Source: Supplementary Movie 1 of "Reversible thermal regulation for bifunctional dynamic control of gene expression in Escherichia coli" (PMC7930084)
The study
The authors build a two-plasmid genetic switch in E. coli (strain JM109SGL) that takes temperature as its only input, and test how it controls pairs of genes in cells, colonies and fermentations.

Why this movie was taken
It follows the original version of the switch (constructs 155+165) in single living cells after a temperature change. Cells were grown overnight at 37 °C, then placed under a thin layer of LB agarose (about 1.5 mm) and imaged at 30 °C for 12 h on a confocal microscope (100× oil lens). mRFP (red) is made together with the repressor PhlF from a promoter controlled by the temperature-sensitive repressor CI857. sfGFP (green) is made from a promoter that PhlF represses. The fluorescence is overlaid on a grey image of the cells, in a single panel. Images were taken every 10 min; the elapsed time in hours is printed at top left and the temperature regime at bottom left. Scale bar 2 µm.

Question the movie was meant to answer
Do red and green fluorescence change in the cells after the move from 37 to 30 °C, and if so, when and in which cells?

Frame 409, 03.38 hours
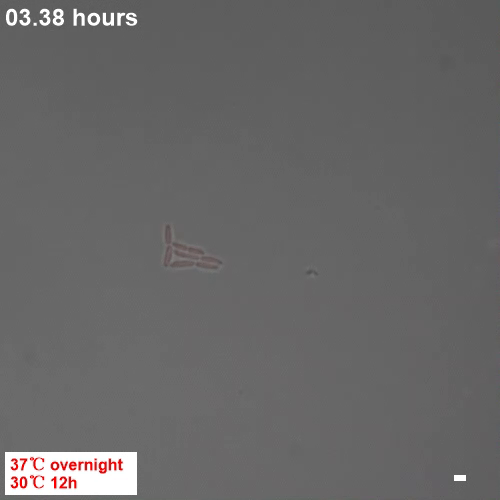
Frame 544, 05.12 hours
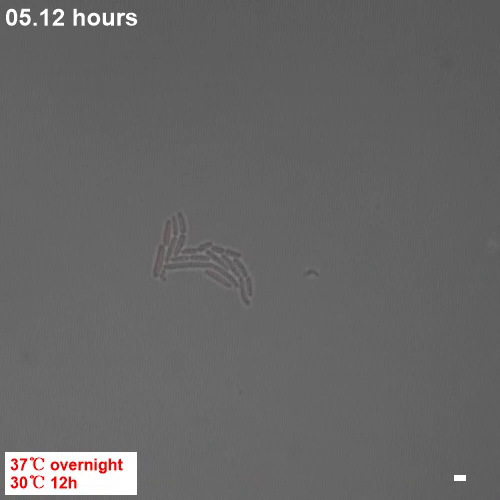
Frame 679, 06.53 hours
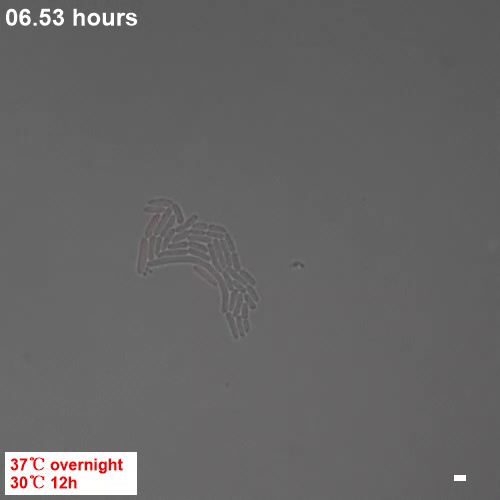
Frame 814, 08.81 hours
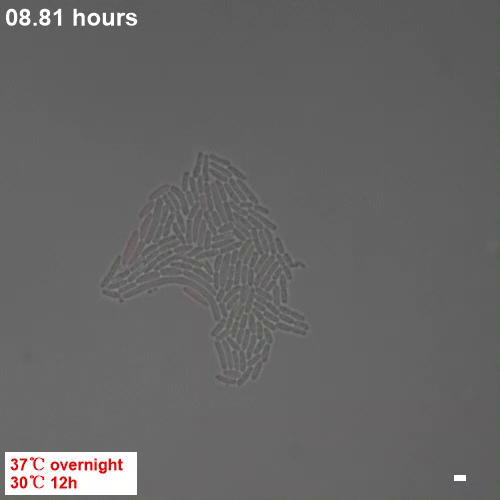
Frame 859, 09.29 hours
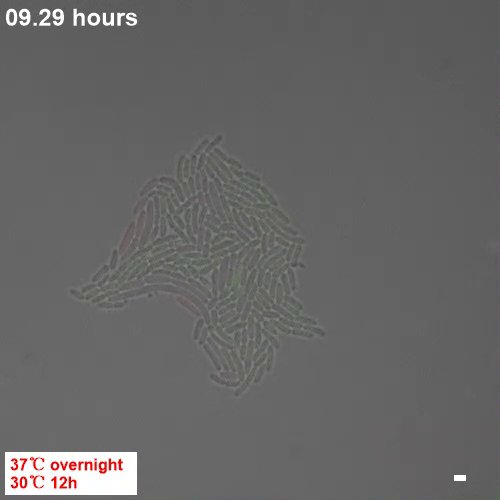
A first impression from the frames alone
One division yields opposite fates: a stalled mRFP-retaining cell and an elongating, rarely dividing sister whose apparent descendants stay dark. Seen: the slow cell's sister becomes a long rod that elongates while losing mRFP, and a nested bundle of long rods with little of either reporter later occupies this site. Low mRFP without sfGFP is not explained by the simple cascade. Inference: unequal plasmid or damage inheritance could produce both abnormal growth and failed sfGFP expression, or residual PhlF below detection could keep the bundle dark. Descent through the crowded stage is probable, not proven.

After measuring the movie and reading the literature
Two sister cells stop growing and stay non-green
After one division in this single filmed colony, one sister stopped early and kept its red protein while the other lost its red by growing into a long undivided filament and then also stopped; neither showed clear green while their neighbours did, which fits a switch that needs continued growth, although the cause was not tested.

Limits first: this is one sister pair in one colony. Repressor level, plasmid content and viability cannot be measured, and growth versus green was not scored across the colony.

The first reader saw a division whose products behaved differently, and a dark bundle of long rods later at the same place. The pixels support the first half and correct the second.

One of the four early cells divides at about 2.93 h. The right daughter reaches about 28 px, stops at about 4.2 h and keeps visible mRFP to the end. The left daughter elongates from 23 to 115 px between 3.38 and 5.92 h without a septum, and its red falls to background, as dilution predicts.

The new point is what follows. From 6.53 to 11.13 h the left daughter stays at 115 +/- 3 px with no resolved septum, while colony area doubles every 1.4 h. The 'elongating sister' is a second arrested cell, stopped later. The bundle is not its progeny: the upper rods come from a neighbouring row of initially normal-length cells already outside it at 6.5 h. This meets much of the reader's own refutation test.

Green excess along the filament is -1.4 to +1.0 at 6 of 6 times, against 13-30 in neighbours from f917. A stretch at its left end reads 2.4-4.8 late, and the dark patch shrinks from 2667 to 1101 px, so weak late green is not excluded.

This does not contradict the cascade. The whole colony has low red and no green from about 5 to 9 h, and the authors attribute the lag to slow dilution of PhlF. The filament had an estimated 5-6 doublings, against at least 8.4 for the colony by 12 h. Four of four length-followed arrested cells lack clear green to 10.9 h; one reads 2.9-4.7 later. Against a strict rule, an upper-row rod lengthened slowly and stayed nearly dark. A study of NOT gates including PhlF gates found output more than 100-fold lower under growth arrest and predicts such false negatives. Dilution failure and low synthesis cannot be told apart here.

Why the cells arrested is untested. Cm and Kan plasmids on an antibiotic pad allow plasmid loss or chloramphenicol growth bistability; damage is possible, though JM109 is recA1 (established knowledge), which argues against SOS filamentation. No opened movie repeats the experiment.

Overall: a real but singular pair, ordinary in its reporter behaviour.

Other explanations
None of a-d was tested; they concern why the cells arrested.
(a) Loss of the sfGFP or a resistance plasmid on a drug-containing pad: about 20%. For: p15A-Cm and pSC101-Kan plasmids, antibiotics in the pad; L grows about 2.3 doublings, then stops. It would also explain missing green directly. Against: no plasmid marker; R also arrests but was red when it did; loss of an empty plasmid did not cause filamentation elsewhere.
(b) Growth bistability under chloramphenicol with plasmids kept: about 20%. For: several cells arrest. Against: pad drug dose not found.
(c) Chromosome or light damage: about 30%. For: filamentation then arrest. Against the SOS route: JM109 is recA1 (established knowledge).
(d) Age or stationary-phase injury of the founder passed unequally: about 20%. Against: two upper-left slow cells appear to be each other's sisters, so arrest does not always come with an opposite-fate sister.
(e) Artefact (focus, compression, scaling) as the whole cause: about 5%. Against: adjacent cells read green at the same time. For: chroma blocks and glare do affect the small late values.

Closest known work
Nearest: PMC13505334 (opened, passages): NOT gates, including PhlF-based ones, in growth-arrested E. coli; unrepressed output falls more than 100-fold and arrested cells appear as false negatives. Same logic; there arrest is imposed, here it is spontaneous within a growing colony. What is left as new is only one described sister pair.
PMC7930084 (source, opened): same movie and the PhlF-dilution explanation of the lag; not the pair.
PMC10953537 (opened, passages): chloramphenicol-resistant E. coli in chloramphenicol, slow and fast growers with low or high expression; different circuit, no repressor dilution.
PMC9839882 (opened, passages): plasmid-free cells filament under ciprofloxacin or cephalexin and bud short cells at tips; different drugs, SOS-linked.
PMC10899753 (opened, passages): plasmid loss followed in single cells; filamentation or arrest with toxin-antitoxin plasmids, not with an empty one.

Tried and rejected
Continued elongation of L after 6.5 h: rejected by traced lengths. Descent of the whole bundle from L: rejected; upper rods are a separate row. Return of mRFP in the late bundle (brownish tint): red along L is 1.3-3.3 at f877-1077 next to red R, but -0.4 to 1.3 on the part away from R, so bleed suffices. Edge position or focus as the whole cause: rejected by green neighbours at the same edge. Left unresolved: R's red drops from 7.9 to 3.1 between f491 and f517 and later reads 4-9, so the display is not calibrated and bleaching cannot be quantified; late weak green on L. One failed mask at f251 ignored. End points were picked by eye, about +/- 3 px; L's right tip is uncertain after f1017.

